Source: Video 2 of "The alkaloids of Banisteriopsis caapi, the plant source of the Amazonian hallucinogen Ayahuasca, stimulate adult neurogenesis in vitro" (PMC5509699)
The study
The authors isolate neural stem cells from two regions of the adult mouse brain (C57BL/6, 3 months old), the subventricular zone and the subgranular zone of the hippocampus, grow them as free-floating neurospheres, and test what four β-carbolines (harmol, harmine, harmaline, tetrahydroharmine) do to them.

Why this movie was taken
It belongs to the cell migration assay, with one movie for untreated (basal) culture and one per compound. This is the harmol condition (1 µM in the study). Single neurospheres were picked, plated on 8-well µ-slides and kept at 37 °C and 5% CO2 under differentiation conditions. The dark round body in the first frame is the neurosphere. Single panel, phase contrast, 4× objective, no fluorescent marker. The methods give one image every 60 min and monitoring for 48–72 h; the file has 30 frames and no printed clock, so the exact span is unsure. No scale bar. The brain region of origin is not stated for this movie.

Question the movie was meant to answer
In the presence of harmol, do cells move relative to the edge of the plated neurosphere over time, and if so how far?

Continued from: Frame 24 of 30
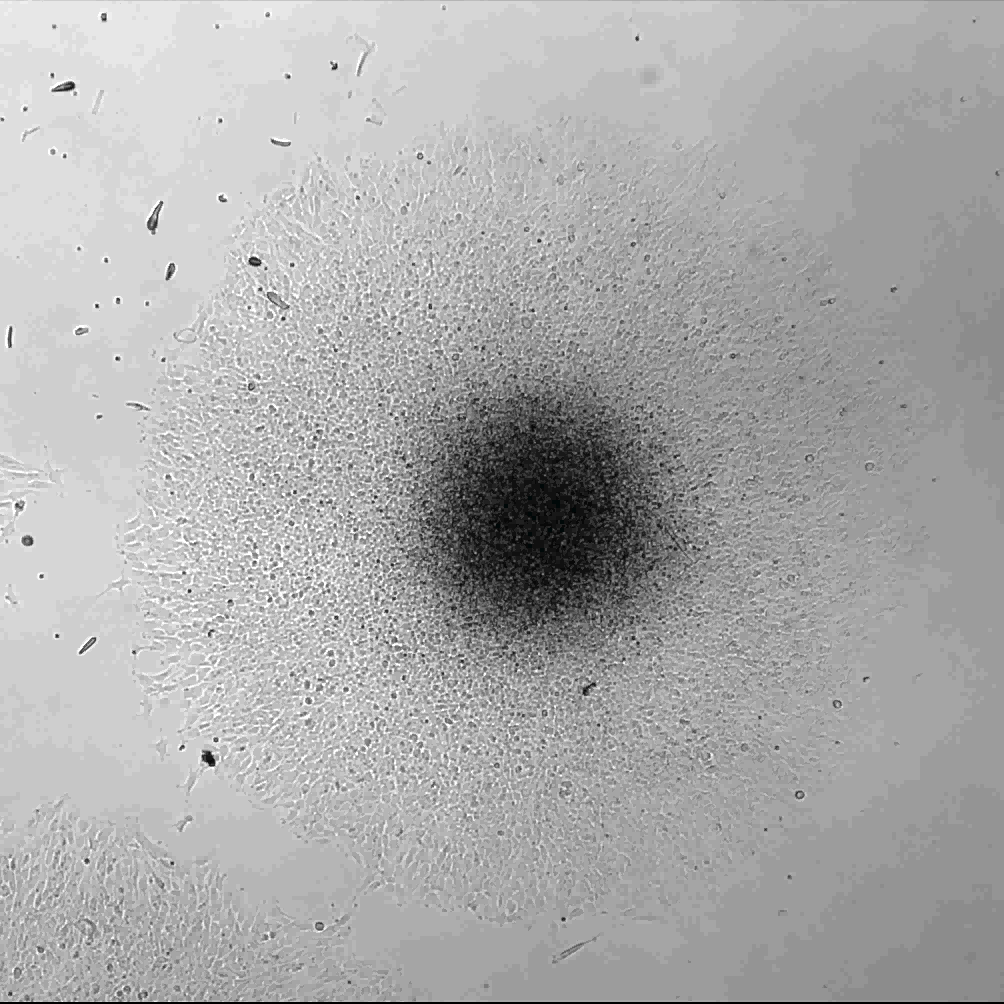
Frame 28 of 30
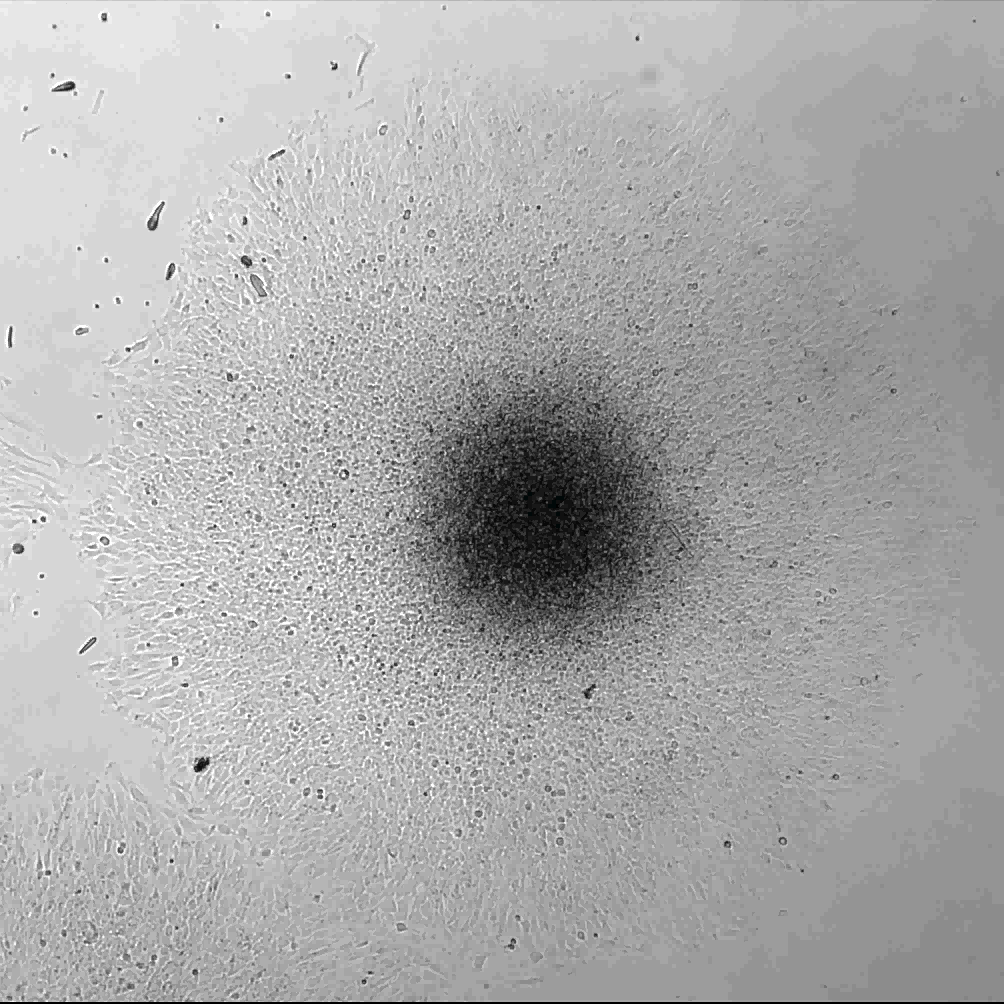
The neurosphere's sheet keeps advancing at about the same front speed, and it now meets its neighbours. Its radius grows by about another tenth while the core pales only slightly. Cells bridge the gap to the corner colony by frame 26 and close most of it by frame 28, leaving no sharp boundary or obvious pile-up. The two populations probably touch and may interleave, but unlabelled cells cannot be assigned to either. Streams from the left field edge also reach the rim, so the upper and right fronts are now the fairer places to measure migration.

Individual departure continues but stays short-range. Below the lower edge, the slender pair stretches end to end in frame 25, joined by a thin process; from frame 26 only the leading cell stands clear, and it nearly stops, so that by frame 28 the sheet has almost caught it. At the left, the branched cell walks clear of the rim in frames 26–27, then is back in contact by frame 28. Single cells can therefore outrun the sheet for a few frames, but they have not colonised the space far ahead of it.

Paired, rounded cells appear near the lower rim in frames 27 and 28; they may be dividing, though dying cells can also round up. A rod touched by the upper-left rim rotates and shifts inward, again consistent with rearward traction. Another rod, deeper behind the rim, turns and moves outward with the sheet.

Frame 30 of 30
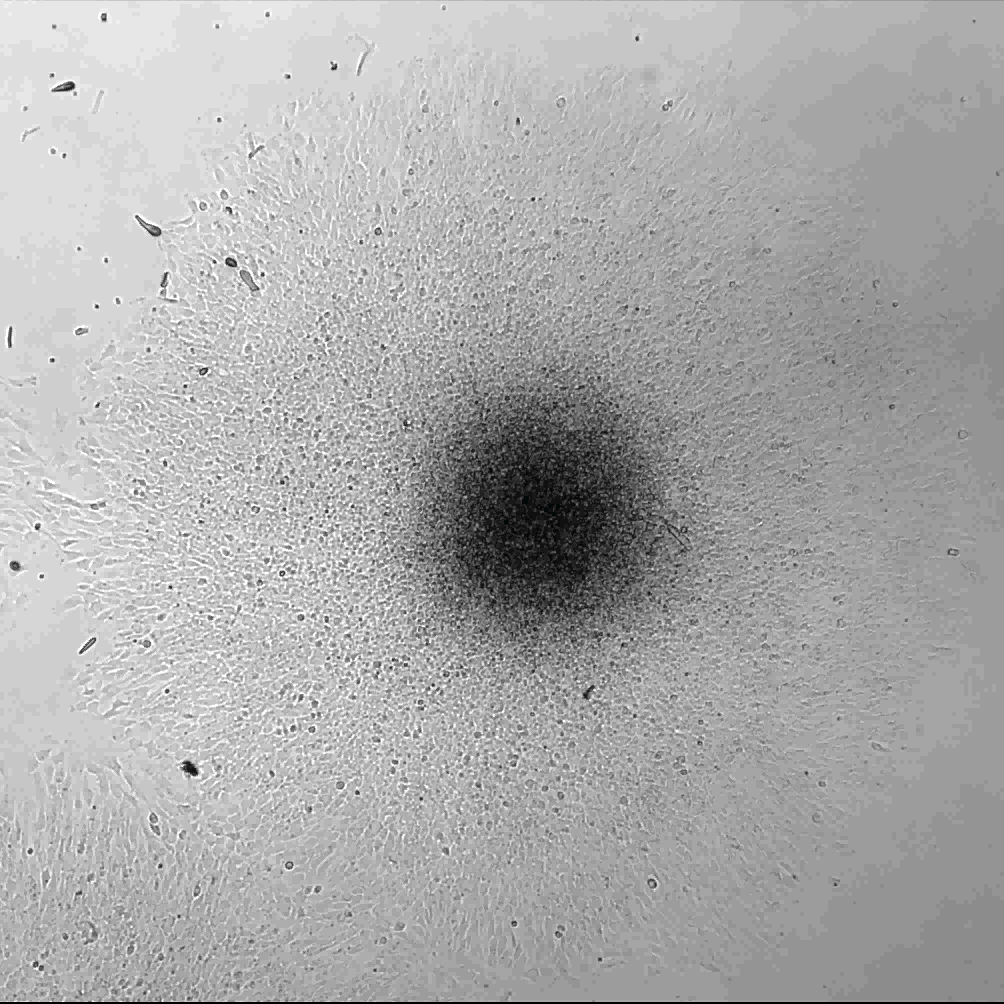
The sheet is still crawling outward when the movie ends, with no sign of a plateau. In two frames its radius grows by about a twentieth and its area by roughly a tenth, close to the recent front speed. The mound remains opaque and the lower-flank particle hardly moves, so the advance is still concentrated toward the rim.

Rim cells keep pulling on what they meet: a rod ahead of the upper-left edge stays put, then swings round as a cell process reaches it, probably through adhesion and actomyosin traction. Particles already within the sheet there, and the one at the lower-left rim, move outward. The left stream and corner colony mingle further with the rim, though small gaps remain. Some cells are probably also dividing: near the lower rim, the rounded pair of frame 28 gives way to two slender cells lying side by side in frame 29, and another rounded pair stands there in frame 30. Division may thus add cells to the sheet, but this does not measure how many.

The front ends at roughly 3.7–3.8 times the starting radius, mostly by collective migration. Cells therefore do leave the original sphere in harmol. The untreated sphere reaches about 3.3 times its own, similar starting radius over the same number of frames, so this sphere spreads further, but single spheres cannot establish that harmol is the cause, and the distance in micrometres requires a scale.

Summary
The attached neurosphere turns from a ball into a broad sheet. Cells probably grip the substrate through integrins and crawl on actin, while cadherin contacts hold most of them together. At frame 1 it is compact, with a thin fringe. By frame 5 its edge has spread to about 1.6 times the starting radius, and the collar is only one or a few layers deep. Flattening of the ball probably adds to this fast phase. The front then slows to roughly 60% of its early pace per frame and stays nearly constant from about frame 8 to frame 30. Rim cells elongate outward from about frame 12. A few separate around frames 20–27, but the sheet or their own return brings them back by about frames 28–30. By frame 28 the sheet has met the corner colony and cells from the left. A dark mound persists, narrowing slowly and probably supplying cells; paired rounded cells near the lower rim suggest some division too. At one image per hour the movie spans 29 h; if it covers the stated 48–72 h, frames are further apart.

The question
Yes: in harmol, cells move well beyond the original neurosphere edge, mainly as a continuous sheet. Along the upper and right sides the front ends at about 3.7–3.8 starting radii, a net advance of roughly 2.8 starting radii, or 1.4 original sphere diameters. Frames 1, 5, 16 and 24 show the progression before the neighbours' contact complicates the left side. The untreated sphere, of similar starting size, reaches about 3.3 of its own radii, so its edge advances about three-quarters as far. Most of the harmol sphere's lead is gained by frame 12; after that its front is only slightly faster. Its dark mound narrows, whereas the untreated mound widens to nearly twice its starting radius, as if it unloads its cells more slowly. The harmol sphere already has a fringe at frame 1 and has neighbours, and there is one sphere per movie, so the comparison fits a harmol effect without proving it. Later work, citing an earlier in vitro study, says that these β-carbolines, harmol included, promote progenitor migration [PMC7522265]. The answer is clear for outward movement but partial for distance, because micrometres need a scale and speed needs timing.

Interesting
1. The front advances quickly to frame 5, then almost linearly, while the untreated front moves at a slower, fairly steady pace throughout. Harmol might hasten attachment and flattening more than sustained crawling, or this sphere may simply have been plated or flattened earlier. Human neurospheres also slow after their first day of migration [PMC8915868]. I am fairly sure of the slowing, less of its cause. Side-view imaging of mound height in replicate spheres aligned to first attachment, with myosin II or Rac inhibition and proliferation blocked, would separate the contributions.

2. Separate outgrowths merge by frames 28–30 without a visible boundary or pile-up. Their cells may accept one another as neighbours through shared adhesion, or intermix. Contact is likely; mixing is uncertain. Differently labelled spheres, imaged with N-cadherin perturbation, would test this.

3. Cells facing the neighbouring populations form looser, more elongated streams than much of the upper rim, already at frame 16 and clearly by frame 24. A secreted attractant or local substrate difference could cause this. However, the untreated sphere, with no neighbour in view, also shows its loosest, most elongated cells on the left and lower left, where contrast is best, so attraction is not needed to explain it; confidence is low. Isolated and paired spheres on uniform laminin, with cell tracking and GFAP/doublecortin staining, would test direction and cell identity.

